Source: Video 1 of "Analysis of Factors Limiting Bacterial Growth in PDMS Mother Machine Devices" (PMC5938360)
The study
The authors grow E. coli in narrow dead-end microfluidic channels of different widths and lengths, moulded in the elastomer PDMS, and compare cell size and doubling time with liquid culture. Medium flows through a main channel past the open ends. The cell at the closed end is called the mother cell.

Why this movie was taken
It accompanies the figure on growth in channels of different sizes. The strain is AJ5, a BW25113 derivative carrying tagRFP-T in place of leuB. Red is tagRFP-T in the cytoplasm; grey is apparently phase contrast. Single panel, one channel. Cells were kept at 28°C in M9 medium with glucose and casamino acids for at least 14 h before imaging. The printed clock runs from 0 to 366 min. Scale bar 2 µm.

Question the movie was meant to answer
How do the bacteria in a channel of this size behave over about 6 h, in arrangement, position, size and number?

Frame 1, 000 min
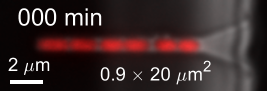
A single file of E. coli lives in a dead-end PDMS channel about as wide as one rod. Nutrients must diffuse in from medium flowing past the mouth, and waste must leave the same way. Each rod normally grows by inserting new wall along its sides, then divides at mid-cell where the FtsZ ring directs septum building. Because the closed end blocks movement inward, growth should push neighbours toward the mouth, where flow can carry them off, while the mother cell keeps its old pole at the dead end. The experiment asks whether such a channel sustains steady growth for 6 h, and whether confinement or nutrient supply alters size, position or number. By the scale bar, the path from the mother's pole to the mouth is only 12 to 13 µm, about 5 µm shorter than in the companion movie with the same label, so this is probably the 15 µm channel mislabelled. That matters because a shorter channel should feed its deepest cells better.

The file now holds six cytoplasmic compartments, filled with tagRFP-T and spanning roughly 10 µm from the closed end to the start of the flared mouth. Each is about 1.2 to 1.8 µm long, the longest being the mother's. They form three pairs, with shallower junctions within pairs than between them, so these are probably sisters late in septation or just divided; tagRFP-T alone cannot show whether the septa are complete. All contain reporter, so none has obviously lysed. The two deepest hold about 10 to 20% less than the outer four, which could reflect faster recent growth, but one frame cannot show growth.

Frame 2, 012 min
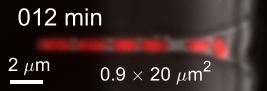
All six cells are growing, and growth is pushing the file toward the mouth. With its old pole held at the dead end, the mother lengthens from about 1.8 to 2.0 µm and its neighbour from about 1.5 to 1.8 µm. Because each cell's growth displaces every cell beyond it, the front of the inner four advances about 1.2 µm. Summed length rises by roughly a sixth; blurred edges make that approximate, but it suggests a doubling time of about an hour.

The outermost pair has moved farther than this pushing requires, opening a gap of about 1.2 µm behind it. Drift or weak flow in the flare probably carried it. Its leading cell now lies steeply tilted to its sister; since a shared rigid wall would resist such bending, these sisters have probably finished septation. The gaps in the other pairs also widen, consistent with maturing poles. No cell has been added or lost.

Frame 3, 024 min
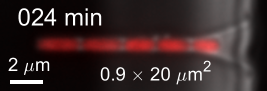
The chain has lost its outermost cell while the others keep growing. The tilted cell is gone at 24 min and its sister remains at the start of the flare, confirming that the two had separated. Flow past the mouth probably swept it away, although its exit falls between frames.

The inner four cells lengthen by about 14% in total, matching the earlier doubling time of roughly an hour. The mother reaches about 2.3 µm and her neighbour 2.2 µm. These deepest cells elongate at least as fast, proportionally, as the next two, so nutrient supply shows no obvious shortfall toward the closed end over this interval.

Their combined growth advances the fourth cell's front about 1.2 µm, while the remaining outer cell moves only about 0.5 µm. The file has therefore largely closed the earlier gap. None of the five survivors shows a clear mid-cell constriction, so they are probably still elongating before division.

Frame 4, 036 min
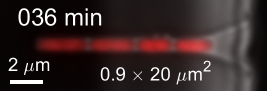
The file loses its second cell to the main channel while the remaining four keep elongating. The outer sister, which sat at the start of the flare at 24 min, is gone by 36 min. The fourth cell's front has advanced about 1.2 µm, well past where the lost cell's rear lay, so growth behind it probably pushed it out until flow could carry it off, though its exit falls between frames.

The four survivors lengthen by about an eighth in total, slightly less than in the previous interval but within the uncertainty of blurred ends. The gain is uneven: the mother, now about 2.9 µm and roughly 1.6 times her starting length, gains nearly a fifth, while the cell nearest the medium gains only about 5%. Her neighbour reaches about 2.7 µm. The deepest cell is therefore elongating fastest, the opposite of what starvation at depth would give. No cell has clearly divided, and the drop in number reflects export rather than halted growth.

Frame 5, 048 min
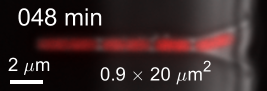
The mother has about doubled her starting length without visibly dividing, reaching about 3.6 µm, while her neighbour reaches about 3.0 µm. Both show a faint dip in tagRFP-T near mid-cell. This could be the start of septation, where FtsZ-directed wall synthesis narrows the cytoplasm, but the dips are shallow and could be uneven reporter signal, perhaps from segregating nucleoids excluding protein. No new gap splits either cell, so the count stays at four.

Elongation has been faster toward the closed end. The start of the movie gives doubling times of roughly 47 min for the mother, 55 min for her neighbour and 65 min for the third cell, so starvation at depth is unlikely. TagRFP-T has also fallen by about a third in the mother and less in the outer cells. Faster growth diluting the reporter would produce that pattern, which suggests that the cells were growing more slowly before the movie began; bleaching could contribute but should not favour depth.

This growth pushes the fourth cell into the flare, its front advancing about 1.4 µm. Without the narrow walls to align it, the cell tilts along one side of the flare. It remains next to the third cell, so pushing alone can account for its advance; flow may be helping to turn it.

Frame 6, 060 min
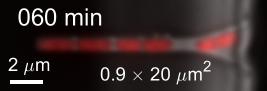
The two deepest cells divide within the same 12 min. New gaps in tagRFP-T split the mother (daughters about 2.0 and 1.9 µm) and her neighbour (about 1.5 and 1.6 µm), close to the middle, where reporter dipped at 48 min; those dips now look like early septation. The mother's gap is wider, so her new poles are probably more mature, while the neighbour's wall may still be joined. Their near-synchrony fits the idea that they began as newly separated sisters. The mother keeps the old pole at the closed end, and lengthening of both lineages continues at roughly the earlier rate.

The cell now in the flare is probably the former third cell, about the right length and faintly dipped at its middle. The fourth cell would then have been swept away, and the third carried out faster than growth could push it, leaving about 1.5 µm empty behind it. That exchange falls between frames. Two divisions and one loss bring the count to five.

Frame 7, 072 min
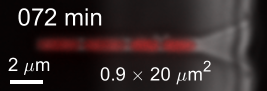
The four inner cells keep elongating after division while the channel loses the cell in its flare, taking the count from five to four. The mother reaches about 2.5 µm and her daughter about 2.4 µm, while the neighbour's two daughters reach about 1.7 and 2.0 µm. All four appear to have resumed wall insertion promptly after septation, with no visible growth pause. Their combined length rises by about a fifth to a quarter, a little above earlier intervals but within the blur of the cell ends. The mother's lineage gains at least as much proportionally as the outer pair, so the closed end still shows no supply deficit.

Growth advances the file's front about 1.5 µm, filling the empty stretch only to where the lost cell's rear had been. Pushing was therefore not clearly needed to expel it; flow probably removed it, though its exit falls between frames. Every remaining cell now descends from the two deepest founders, showing how export favours lineages near the dead end.

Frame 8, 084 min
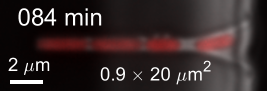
The neighbour's two daughters, split at 60 min, are now fully separate: about 1 µm of cell-free channel lies between them at 84 min. That settles the earlier doubt over whether their wall was still joined. The outer daughter's rear has advanced about 2 µm, while the front of the cell behind it has advanced only about 1.2 µm, so pushing cannot explain the whole move. Weak flow or drift in the flare, where the walls no longer grip it, probably carried it the rest of the way and turned it to lie along one side.

All four cells keep elongating, but unevenly. The mother and her daughter each gain about 17 to 19%, reaching about 3.0 to 3.2 µm, while the two cells nearer the medium gain only about 10%. As in the first cycle, the deepest cells grow faster, so there is still no sign of depletion at depth. Neither shows a clear mid-cell constriction, and the count remains four.

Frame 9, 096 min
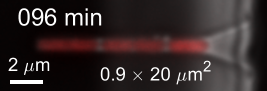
The mother and her daughter are approaching another division as the channel loses the cell in its flare, cutting the count from four to three. Both are now about 3.6 to 3.9 µm, at or above the mother's length at 48 min, just before her last division was seen. The daughter's tagRFP-T dips near mid-cell, and the mother's may too, more faintly. This is probably early septation, but no gap divides either cell yet.

The mother has grown from about 2.1 µm at 60 min, a doubling time near 45 min. The two deepest cells gain about 20% each over this interval and the third only about 10%, so the closed end again shows no nutrient deficit; the slower growth is on the side nearer the medium.

Growth advances the third cell's front about 1.6 µm, roughly 0.6 µm beyond where the lost cell's rear lay. Pushing could therefore have helped eject it before flow carried it off, though its exit falls between frames.

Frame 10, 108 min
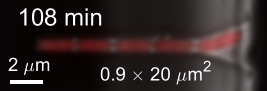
The mother and her daughter both divide within this 12 min, raising the count from three to five. New tagRFP-T gaps split each near its middle, making early septation the likely cause of the daughter's dip at 96 min. The four products are about 2.0 to 2.4 µm, the daughter's pair being slightly longer, and the mother begins this cycle at nearly the same length as at 60 min. Her divisions appear about 48 min apart (±12 min sampling), consistent with her elongation and with stable size control at the closed end.

Her tagRFP-T has halved since the start, and the four new cells are now the dimmest in the channel. Rapid growth outpacing reporter synthesis could explain this, with bleaching a possible contributor.

The outermost cell, born in the same interval as the two that divided, reaches about 2.6 µm without a clear septum. It started shorter, about 1.6 µm; in other work E. coli adds a roughly constant length per cycle (PMC4672070), so it probably has more to add.

Growth behind it advances the file about 1.7 µm, and its rear moves by the same amount. Pushing alone can therefore explain its entry into the flare, where it lies along one side.

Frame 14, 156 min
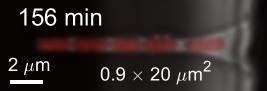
The channel completes a full growth and division cycle and ends where it started, with five cells, because three divisions balance three losses. The outermost cell leaves by 120 min and the next by 132 min. The remaining three then all divide by 144 min, making six, and another outer cell is gone by 156 min. The file advances into the space held by the first two, so pushing could have brought them to the flow. Before the third loss, the cell behind moves about 0.5 µm farther than the file pushes it, so drift or flow probably helped there.

The mother grows from about 2.1 to 3.0 µm by 132 min and shows a faint septum at 144 min. By 156 min a distinct gap separates her, at about 1.9 µm, from a daughter of about 2.2 µm. Judged by clear gaps, her cycle is again roughly 48 min. Her lineage lengthens about 1.9-fold, as do the next two, so growth is now even along the file and the closed end still shows no sign of starvation. Her tagRFP-T has stopped falling, as expected once synthesis and dilution balance. The three divisions falling together reflect shared recent ancestry.

The cell lost first was the last descendant of the mother's original neighbour, so every resident now descends from the founding mother.

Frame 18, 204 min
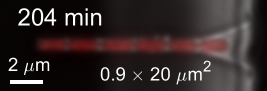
Another round of near-synchronous division more than offsets export, raising the count from five to six. The outermost cell is gone by 168 min and the next by 192 min. Growth behind the first advances the file past the place its rear had occupied, so pushing could have helped expel it. The second moves about 2 µm to lie tilted in the flare at 180 min, while the cell behind advances only about 1 µm, so drift or flow probably helped carry it out.

The remaining three lengthen to about 2.9 to 3.3 µm by 192 min. All three then show mid-cell dips in tagRFP-T, and clear gaps split them by 204 min, as expected if their septa matured together. The mother's clear gaps are again 48 min apart, but she divides at a smaller size: her new length is about 1.7 µm, against about 1.9 µm at 156 min and 2.1 µm at 108 min, a steady fall larger than the blur. Her lineage lengthens about 1.85-fold over the cycle and the others' by similar amounts, so growth is slightly short of doubling along the whole file rather than only at depth. All six residents now trace back to the mother before her 108 min division.

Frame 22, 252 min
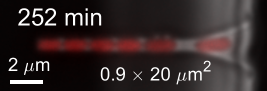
Division keeps its earlier rhythm while the inner cells fall well short of doubling, so they are born shorter. The mother grows from about 1.7 to 2.3 µm by 228 min; a septum as faint as those at 144 and 192 min appears at 240 min and a clear gap by 252 min, again 48 min after her last. Her birth length is now only about 1.4 µm, continuing the decline seen at 204 min.

Her lineage lengthens about 1.75-fold over 48 min, her neighbour's about 1.65-fold and the third cell's about 1.9-fold. The two deepest cells therefore now lag, the first hint of slower growth at depth, perhaps from poorer supply; the differences are small. In other work, slower-growing E. coli are smaller (PMC3723540), which fits. TagRFP-T brightens by about a quarter in the deepest cells but hardly in the outer two. Slower dilution would do this, and a change in illumination or focus alone should affect the whole file.

The outer three cells leave, one per interval, by 240 min. The last advances farther than the cell behind it, so flow or drift probably helped. Three divisions restore the count to six.

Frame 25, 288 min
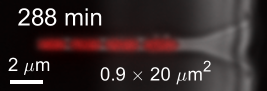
Growth is now clearly slowing toward the closed end. Over 36 min the mother lengthens by only about a fifth to a quarter (to about 1.7 µm) and her three neighbours by roughly a third to two fifths. That implies doubling times near 2 h for the mother and 75 to 85 min for the other three. The outermost two cells, while still present, gain about a fifth in only 12 min, a pace of about 45 to 50 min. This strengthens the earlier hint of poorer supply at depth, probably because cells nearer the mouth consume nutrients first. Old-pole ageing, which slows elongation in other work (PMC11578582), or resistance to pushing could also slow the mother, though her neighbours lag too. TagRFP-T brightens by more than a third in the mother, as slower dilution would predict, although illumination could contribute.

Division has paused as well: no new gap appears, and the mother shows no clear new septum 48 min after her last was first visible. The count falls from six to four. The outermost cell probably leaves by 276 min, replaced in the flare by the fifth, which is gone by 288 min. Both losses outrun what pushing requires, so flow probably helped.

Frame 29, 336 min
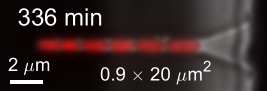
Division resumes from the mouth side inward while slow growth persists at depth. The third cell shows a clear gap by 312 min, the second a fainter one that is distinct by 324, and the mother's opens by 336. Three divisions and the loss of the fourth cell by 312 min bring the count from four to six.

Over 48 min the mother's lineage lengthens about 1.4-fold, her neighbour's about 1.55-fold and the third's about 1.75-fold, doubling times of roughly 95, 77 and 60 min. Growth improves steadily toward the medium, which favours poorer supply at depth over failing medium, though the mother's age could still add to her lag. Her cycle stretches to about 96 min, but she is born at about 1.2 µm, close to her last birth length, so division has probably slowed to match growth at a smaller size. Her end of the file again carries the brightest tagRFP-T, with levels falling from depth to mouth, consistent with slower dilution.

The third lineage briefly moves ahead of the second's push at 312 min, while the mother shifts about 0.1 µm off the closed end. Both suggest that flow drew the file outward; the gap ahead of the second lineage is closed by 324 min.

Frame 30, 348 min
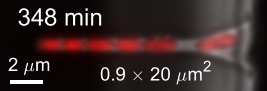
Growth still falls off with depth, and the outermost cell has broken away from the file into the flare. The inner four cells, including the mother at about 1.3 µm and her newest daughter at about 1.2 µm, lengthen by only about 3 to 7%, while the two nearest the medium gain about 12 to 14%, reaching about 2.0 and 2.25 µm. Small lengths and blurred ends make single-interval rates rough, but the contrast matches the slow growth at depth seen since 252 min and again favours poorer supply there, though the mother's age could contribute.

The outermost cell's rear advances about 1.9 µm while the front behind it moves only about 0.8 µm, leaving roughly 1.3 µm of empty channel. Pushing therefore cannot account for its whole move; drift or weak flow probably helped carry it and tilt it along one side. Its tagRFP-T dips faintly near mid-cell, possibly early septation, but no gap divides it. The count stays at six, with no new division or loss.

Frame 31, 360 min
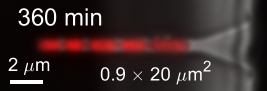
The cell nearest the medium is now doing most of the growing, while the channel loses the cell in its flare and the count falls from six to five. The outermost remaining cell lengthens by about a fifth, from roughly 1.9 to 2.25 µm, but the inner four together gain only about 5%, and the mother barely changes at about 1.3 µm. Her gain is within the blur, but the contrast extends the gradient seen since 252 min. Supply therefore still looks adequate at the mouth and poorer at depth, though ageing could add to the mother's lag. The deepest cells also keep the brightest tagRFP-T, consistent with slower dilution.

Growth advances the file's front about 0.75 µm, still some 0.6 µm short of where the lost cell's rear lay. Pushing was therefore not clearly needed to expel it; flow probably carried it off, and whether it divided first cannot be told. No resident shows a new gap.

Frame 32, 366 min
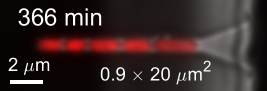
Growth remains strongest in the cell nearest the medium, and the file moves outward with no division or loss. Over these 6 min that cell lengthens by about a tenth, to roughly 2.5 µm, and its neighbour perhaps slightly less. The inner three barely change, with the mother still near 1.3 to 1.4 µm. Such small gains lie close to the blur, but they fit the established gradient. The file's front advances about 0.5 µm to the start of the flare, roughly half of it from the outermost cell's own elongation. No new septum is clear.

The movie ends with five cells in single file, after numbers ranged from three to six as division and export offset each other. The mother first cycled every 48 min or so, then slowed and became smaller. Poorer supply at depth remains likely, but crowding alone cannot explain it, because six cells also filled the channel at the start without a deficit. Something else, perhaps weaker exchange at the mouth or ageing, probably contributed.

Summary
Each *E. coli* rod lengthens and divides near its middle. Because the dead end blocks inward movement, growth pushes the file toward the mouth, where cells enter the flare and disappear, probably swept off by flow. Six cells at 0 min became four by 48 min through export, while the mother doubled from about 1.8 to 3.6 µm. Early growth was fastest at depth, doubling in about 45 to 50 min, against roughly an hour nearer the mouth. Clear gaps marked the mother's divisions at 60, 108, 156, 204 and 252 min, a cycle of about 48 min (sampled every 12 min), often in near-synchrony with her close relatives. Export favoured the deepest lineage, and by 156 min every resident descended from the founding mother.

The mother's newborn length fell from about 2.1 µm at 108 min to 1.4 µm at 252 min as each cycle fell further short of doubling. Growth then slowed most at the closed end, to roughly a 95 min doubling, and her next division showed only at 336 min. Cells near the mouth kept growing well. Poorer supply at depth is the likeliest explanation, but the movie does not measure nutrients. Five cells remained at 366 min.

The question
The cells stay in single file, with the mother at the dead end and the others moving outward, tilting only in the flare (48 and 108 min). Number fluctuates between three and six with no lasting trend, as division and export offset each other. Size is not steady: the mother is born at about 2 µm early on but about 1.2 µm by 336 min, and growth becomes depth-dependent (288, 336 min). The movie answers arrangement, position and number clearly for this channel. It answers size only partly, because blurred ends limit measurement and one channel cannot show what is typical.

The channel's size is itself uncertain. It measures about 12 to 13 µm from end to mouth, some 5 µm shorter than in Video 2, which carries the same 0.9 x 20 label, so it is probably the 0.8 x 15 µm² channel. In Video 2 the mother doubles in roughly 85 to 130 min throughout, with faster growth mostly nearer the mouth. The authors report 71.6 min in liquid culture, so this mother grew faster than that early and slower late; channel size alone cannot explain both.

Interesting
First, tagRFP-T runs opposite to growth. In the mother it halves by 108 min, while she doubles fastest, levels off, then rises about 2.5-fold by 366 min as she slows. The gradient along the file reverses too: the deepest cells begin dimmest and end brightest. Video 2's slow deep cells are also brighter than the fast outer ones. In other work, concentrations of unregulated proteins fall as growth speeds up (PMC3847955). The file may have been recovering from slower growth at 0 min, so supply may fluctuate. I am fairly sure of the pattern but not its cause; illumination could contribute to the shared trend but not the reversal. A tracer dye in the medium would test supply.

Second, the mother added less each cycle, about 2.4, 2.1, 1.7 and 1.3 µm, while her cycle held at 48 min. Then her added length stayed near 1.4 µm while the cycle doubled to 96 min. Division timing may lag behind slowing growth before the two rebalance. I have moderate confidence, from one lineage and 12 min sampling; faster imaging of FtsZ and membrane during a controlled downshift would test it.

Third, divisions that were nearly synchronous early ran from the mouth inward by 312 to 336 min. Local supply may set division timing, although the mother's old pole could contribute. I have low confidence from one lineage; channels open at both ends, or flow changes across many channels, would help separate depth from pole age.

